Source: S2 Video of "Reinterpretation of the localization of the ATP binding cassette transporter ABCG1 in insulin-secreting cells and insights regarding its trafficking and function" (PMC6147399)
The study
The authors re-examine where the cholesterol transporter ABCG1 is found in insulin-secreting cells, using rat insulinoma INS1 823/13 cells that stably express ABCG1 tagged with EGFP at its N-terminus (GFP-G1). They combine cell fractionation, immunofluorescence against organelle markers, turnover measurements and live imaging.

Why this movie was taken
To follow the tagged transporter in a living, unfixed cell, as a complement to the fixed and stained images. Green is GFP-G1, the only marker shown; no organelle is labelled. No drug, temperature shift or knockdown is mentioned for this movie. It is a single panel. Cells were grown in optical dishes and moved to Krebs-Ringer-bicarbonate-Hepes medium for imaging; the fluorescence microscopy in the study used a laser scanning confocal with a 100x objective. There are 40 frames taken at 1 frame per second (about 40 s), and the file plays at 5 frames per second. No clock or scale bar is printed in the frames seen, and the pixel size is not given.

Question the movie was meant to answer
How does the GFP-G1 signal in different parts of a living cell behave over tens of seconds, and does any of it change position?

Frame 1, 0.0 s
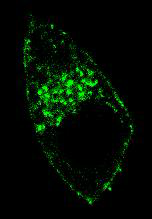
This insulin-secreting beta-cell line makes GFP-G1, a tagged membrane transporter that moves sterols across or between membrane leaflets, and the protein is spread over several membranes at once. ABCG1 is a half-transporter known to work as a dimer. It is made in the ER and reaches the surface through the Golgi, so a snapshot mixes newly made, resident and possibly recycling protein. In other work, its loss impairs insulin secretion, and an earlier proposal placed it on insulin granules. The fixed-cell part of this study instead points to the trans-Golgi network, the endosomal recycling compartment and the cell surface.

Here the transporter is concentrated in a cluster of irregular clumps beside the nucleus, which is the large area that excludes GFP. That position fits trans-Golgi and recycling membranes, but with no second marker I cannot separate them. A thinner, uneven line with brighter patches outlines the cell, consistent with plasma membrane plus perhaps vesicles just beneath it. Small puncta lie in the cytoplasm beyond the cluster and are candidate transport carriers. A thin, straight element, about a quarter of the nucleus's width in length, runs between the nuclear edge and the nearby surface; it could be a tubular endosome or a strand of ER.

One frame shows where the protein is, not whether it moves. The next seconds will test whether the clumps stay put while small carriers travel.

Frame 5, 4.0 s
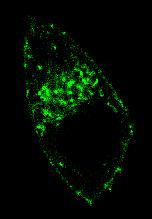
Over these four seconds the GFP-G1 compartments beside the nucleus stay anchored while their membranes remodel locally. Most of the larger clumps can be matched from second to second. However, the elongated one against the nucleus holds until about 2 s, then thins and spreads, and at the cluster's far end a curved element becomes distinct from its neighbour by 3 to 4 s. Tubule bending, separation of adjoining membranes or drift through the thin optical section could each produce this, so I cannot call it fission. The straight element between the nucleus and the surface keeps its length and place.

The small puncta do not behave as one population. Several near the cell's upper pole barely shift, perhaps because they are tethered or docked. One just outside the cluster stays in one place and is brighter now, and another near the lower margin first appears at 3 s, then brightens and shifts slightly along the edge by 4 s. Two frames make no track, and arrival from another focal plane is as likely as transport along microtubules. The brightest patches along the surface largely persist, arguing against wholesale exchange there on this timescale.

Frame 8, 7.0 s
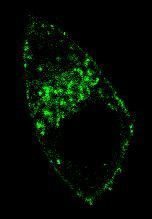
GFP-G1 compartments are now showing mobility at different rates: the perinuclear mass holds its place while a few peripheral elements shift. The punctum that had just appeared near the lower margin stays distinct and creeps a short way along the inside of the surface over three seconds, while the surface patches at the lower pole hold position, so whole-cell drift is unlikely. A fainter spot below the upper pole can be followed less surely, stepping toward the cluster as it dims. That would suit an inward-moving carrier, perhaps endocytic, but spots replacing one another could mimic it.

Between the cluster and the nearby surface, an elongated element is clear at 6 s and more compact at 7 s. It could be a tubule extending from the recycling or trans-Golgi membranes, or one tilting into focus; no outward path is visible. The straight element farther along, between the nucleus and the surface, shortens by about a third or more from 5 s, as a tubule would if it retracted or tipped out of the optical section. Within the mass, a central clump loses definition and a strand lengthens along the nuclear edge, consistent with continued local remodelling.

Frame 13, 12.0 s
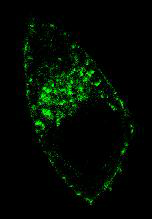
The perinuclear GFP-G1 compartments stay anchored for another five seconds, and the clearest changes are at the cluster's edges. At the end nearest the flank of the nucleus, a clump beside the surface carries a tail that stretches by 10 s. At 11 s a separate spot lies beyond it, and by 12 s that spot has faded while the clump looks curved. This sequence would suit a tubule pulling off a carrier, but a bend leaving the optical section would look similar. At the opposite end, the curved element stays extended until about 10 s, then shortens into a compact body, probably by tubule retraction or tilting. The strand along the nuclear edge keeps much the same place and length, so it is a resident membrane and not an escaping carrier.

The punctum followed along the lower margin weakens at 8 s and is lost by 9 s, with no visible fusion burst, so leaving focus is as likely as delivery to the membrane. A second punctum brightens on the same margin at 10 s, nearer the lower pole, and starts toward the cluster end of the cell by 12 s. On the nuclear flank a surface patch brightens and inches toward the lower pole. Other surface patches keep their general positions while their brightness changes, consistent with local clustering or vesicles just beneath.

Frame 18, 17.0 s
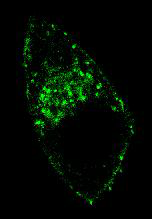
Surface-associated pools of GFP-G1 now move along the cell edge in two places. On the nuclear flank, a bright patch that had been inching along hops toward the lower pole between 13 and 15 s, by about a tenth of the nucleus's width, then stops. On the opposite lower margin, the second punctum glides the other way, toward the cluster end of the cell; it is brightest at 13 s, keeps moving through 16 s and dims by 17 s. Patches on either side of both movers hold position, so the cell is not drifting. This qualifies the earlier view that surface patches simply stay put: the movers are probably vesicles travelling just beneath the membrane, although mobile membrane clusters could look the same.

Between the perinuclear mass and the surface, a small punctum shifts gradually toward the mass from about 14 s and by 17 s sits beside the compact body into which the cluster's curved end element shortened. That is consistent with inward endosomal transport, but no merger is visible. Of two puncta on the upper flank, one brightened only at about 12 s, and both then barely move, as expected for tethered carriers.

The perinuclear compartments stay anchored while clumps within them repeatedly join and separate in outline. The dense body at their nuclear side by 17 s probably reflects tubules rearranging or tilting in the optical section, not new delivery.

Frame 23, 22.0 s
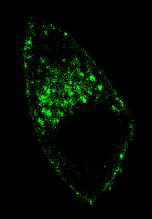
GFP-G1 is lost from one apparently stable peripheral site while the perinuclear compartments mostly stay anchored. Of the two upper-flank puncta I called tethered, the one nearer the cluster holds position through 18 s, fades at 19 s and is gone by 20 s; its neighbour persists. So that pause lasted only about seven seconds. No track or fusion flash is visible, so departure from the focal plane is as likely as membrane delivery. On the surface opposite, near the upper pole, a patch brightens markedly up to 22 s without a visible arrival.

Beside the surface nearer the nucleus, the straight inner element stretches toward the surface patch at 20 s, and the two still form a bent, nearly joined outline at 22 s. This may be a tubule approaching the membrane, but contact is not resolved.

The small punctum beside the larger body dims without visibly merging. The dense body at the nuclear side is already compact and separate by 19 s, supporting local rearrangement. At the cluster's lower end, the clump beside the surface arches, then becomes oblique and smaller, suggesting bending or tilting, not proven budding. That clump has also crept toward the upper pole since the start, by about a tenth of the nucleus's width, while its large neighbour kept its place, so not every part of the mass is equally anchored.

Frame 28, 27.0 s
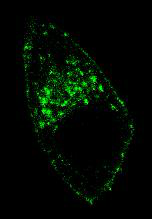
GFP-G1 membranes at the cluster's lower end are extending and recompacting, with one possible carrier leaving. The end clump stretches at 23 to 24 s and is compact again by 25 s. Beside it, a small spot emerges below the nuclear-side clump at 23 s, is lost in diffuse signal at 25 s, and lies slightly farther along the nuclear edge at 26 to 27 s. That would suit a tubule shedding a carrier, but the gap in the track leaves a refocused tubule tip equally possible.

On the nuclear flank, the patch that had slid toward the lower pole and stopped backs up by 23 s, undoing roughly half of that slide, then pauses again, dimmer. Vesicles carrying both dynein and kinesin make such runs, pauses and reversals [PMC10662051], so a motor-driven vesicle under the membrane is plausible, though the motors are not seen here.

Near the upper pole, a surface patch's bright centre shifts along the edge toward the cluster between 23 and 27 s, either by vesicle movement beneath the membrane or because its far part faded. Beside the surface nearer the nucleus, the nearly joined inner element and surface patch are separate by 23 s and remain neighbours at 27 s, weakening the idea of tubule-to-membrane delivery. The main clumps stay anchored.

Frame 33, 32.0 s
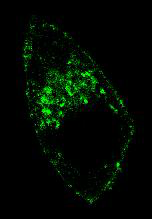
The surface-associated pool of GFP-G1 moves again on the nuclear flank, and two patches come together. The upper one holds until 29 s, then slides toward the lower pole at 30 s and meets its nearly stationary neighbour, leaving a single bright spot at 31 to 32 s. Having earlier run forward and backed up, this element now moves forward again in a faster run than before. Such runs, pauses and a reversal along one line suggest a vesicle on a track just beneath the membrane, although lateral movement of a membrane cluster could also fit. Meeting is not proof of fusion: two overlapping carriers would look the same.

At the cluster's lower end, the candidate carrier reported earlier does not leave. It brightens from 30 s and forms a curved element beside the clumps, so a tubule tip or rearranging compartment is now the better reading. The main clumps stay anchored, while the end nearest the opposite surface remodels from a compact clump into an arc. Just outside that end, the compact body derived from the curved element inches away from the mass toward the inner element.

The inner element lengthens alongside the surface by 32 s without visibly joining it, further weakening delivery. A punctum near the upper pole dims and is lost by 30 s, its fate unresolved.

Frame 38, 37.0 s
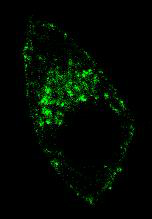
One GFP-G1 compartment now moves outward from the edge of the anchored perinuclear mass. The body between the mass and the nearby surface, which began as the curved element at the cluster's end and has been inching away since, quickens after 34 s, shifts toward the inner element by 36 s and slows. Neighbouring surface patches barely move, so this is probably short transport along the cytoskeleton, although no delivery to the membrane is visible. A fainter spot lies behind it at 36 to 37 s, perhaps a trailing tubule or a separate carrier.

On the nuclear flank, the spot left after the two patches met creeps on until 35 s and reaches the neighbour's own site. At 36 s it drops to the brightness the neighbour had before, and for that one second the stretch of surface just beyond it brightens. Fusion followed by sideways spread in the membrane could do this, as could a carrier stretching out and moving on; one frame cannot decide. On the opposite lower margin, a patch brightens abruptly at 36 s and persists at 37 s. It has no visible track, so arrival from another focal plane is at least as likely as membrane insertion.

Within the mass, the arc loses its lower limb and the central elongated element breaks into separate spots, consistent with continued local remodelling or tilting.

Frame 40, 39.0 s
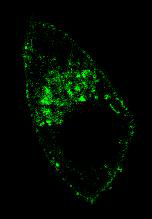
The GFP-G1 membrane beside the surface takes up again the tubular shape it had in the first seconds: the inner element, granular at 37 s, becomes a thin, nearly straight rod by 38 to 39 s, lying alongside the surface patch without joining it. It was as long at the start, then shortened and stretched repeatedly near one place. It probably is a tubular endosome or similar membrane held along the cytoskeleton, although tilting in and out of focus could give the same changes. The body that moved outward has nearly stopped short of it.

On the lower margin, below the cluster, a diffuse patch condenses into one compact spot at 38 s that holds at 39 s. Inserted protein would be expected to spread, so a vesicle or confined cluster fits better.

Within the anchored mass, the central spots line up as a strand at 38 s and separate again, so their earlier break was not lasting fission. Two neighbouring clumps merge in outline.

Over the 39 s, the movie shows anchored perinuclear compartments remodelling while a few small elements make short, intermittent moves; it does not establish delivery to the surface.

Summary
This beta-cell line makes GFP-G1, a sterol transporter that reaches the surface from the ER through the Golgi. It is concentrated in clumped membranes beside the nucleus, with less at the cell edge and in scattered puncta. The position suggests trans-Golgi and recycling membranes, but neither is labelled here.

The perinuclear mass stayed anchored from 0 to 39 s, while its clumps joined, separated and changed shape within seconds. Tubule rearrangement probably contributes, as does tilting through the optical section.

A few smaller elements moved, mostly in short, interrupted steps. One lower-margin punctum crept along the edge around 4–8 s and vanished by 9 s; a second glided the same way along that margin from 10 to about 17 s. A surface-associated patch on the nuclear flank hopped toward the lower pole at 13–15 s, backed up at 21–23 s, then ran forward again at 29–31 s and met a stationary patch. A curved element at the cluster's end became a compact body by 13 s, inched away from the mass, and moved faster at 34–38 s, covering about a quarter of the nucleus's width in all. A straight inner element beside the surface was rod-like at 0–4 s, shortened, and was a rod again by 38–39 s.

No budding, fusion or surface delivery was established. The nearest candidate is at 36 s, when the merged flank spot dimmed and the surface beyond it brightened for one frame.

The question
The movie answers this partly. GFP-G1 pools behave differently: the perinuclear compartments keep their place but remodel (compare 0, 22 and 39 s), much of the surface signal keeps its general position while flickering, and a minority of small elements change position. The clearest movements are the forward, backward and forward runs on the nuclear flank (13–15, 21–23 and 29–31 s), the glide along the lower margin (10–17 s) and the outward shift of the body (quickest at 34–38 s). Neighbouring patches stayed put, so whole-cell drift does not explain them. Total signal falls by about a fifth, probably bleaching, so slow dimming is not evidence of lost protein. Many other changes could be passage through the focal plane. One cell, one marker and one frame per second cannot identify the compartments, establish transport routes or resolve fast carriers.

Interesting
The flank patch ran both ways along one line, with pauses. Vesicles carrying opposing microtubule motors do this [PMC10662051], but surface ABCG1 in other cells also lies along cortical actin [PMC5292732]. I am confident of the movement and its reversal, not of the mechanism. Faster TIRF imaging, with and without nocodazole or latrunculin, would test it.

The compact body can be followed from the cluster's end, which makes it the best candidate for a compartment leaving the mass. It may be an endosome or an autophagosome: the authors present a companion movie as showing GFP-G1 co-migrating with the autophagosome marker LC3. Confidence in its path is good, in its identity low. LC3, Rab11 and labelled transferrin in the same cell would distinguish these.

A lower-margin spot seen at 7 s was lost by 9 s, and another brightened at nearly the same place at 36 s, compacting by 38–39 s. This may be a preferred docking or endocytic site, but two events could be coincidence; confidence is low. Longer recordings with clathrin or exocyst markers, plus a pH-sensitive tag on a lumenal or extracellular loop, could distinguish these.

The inner element recurs near one place from start to end; I am less sure that it is one continuous tubule. An ER marker with fast z-stacks would test its identity and shape.

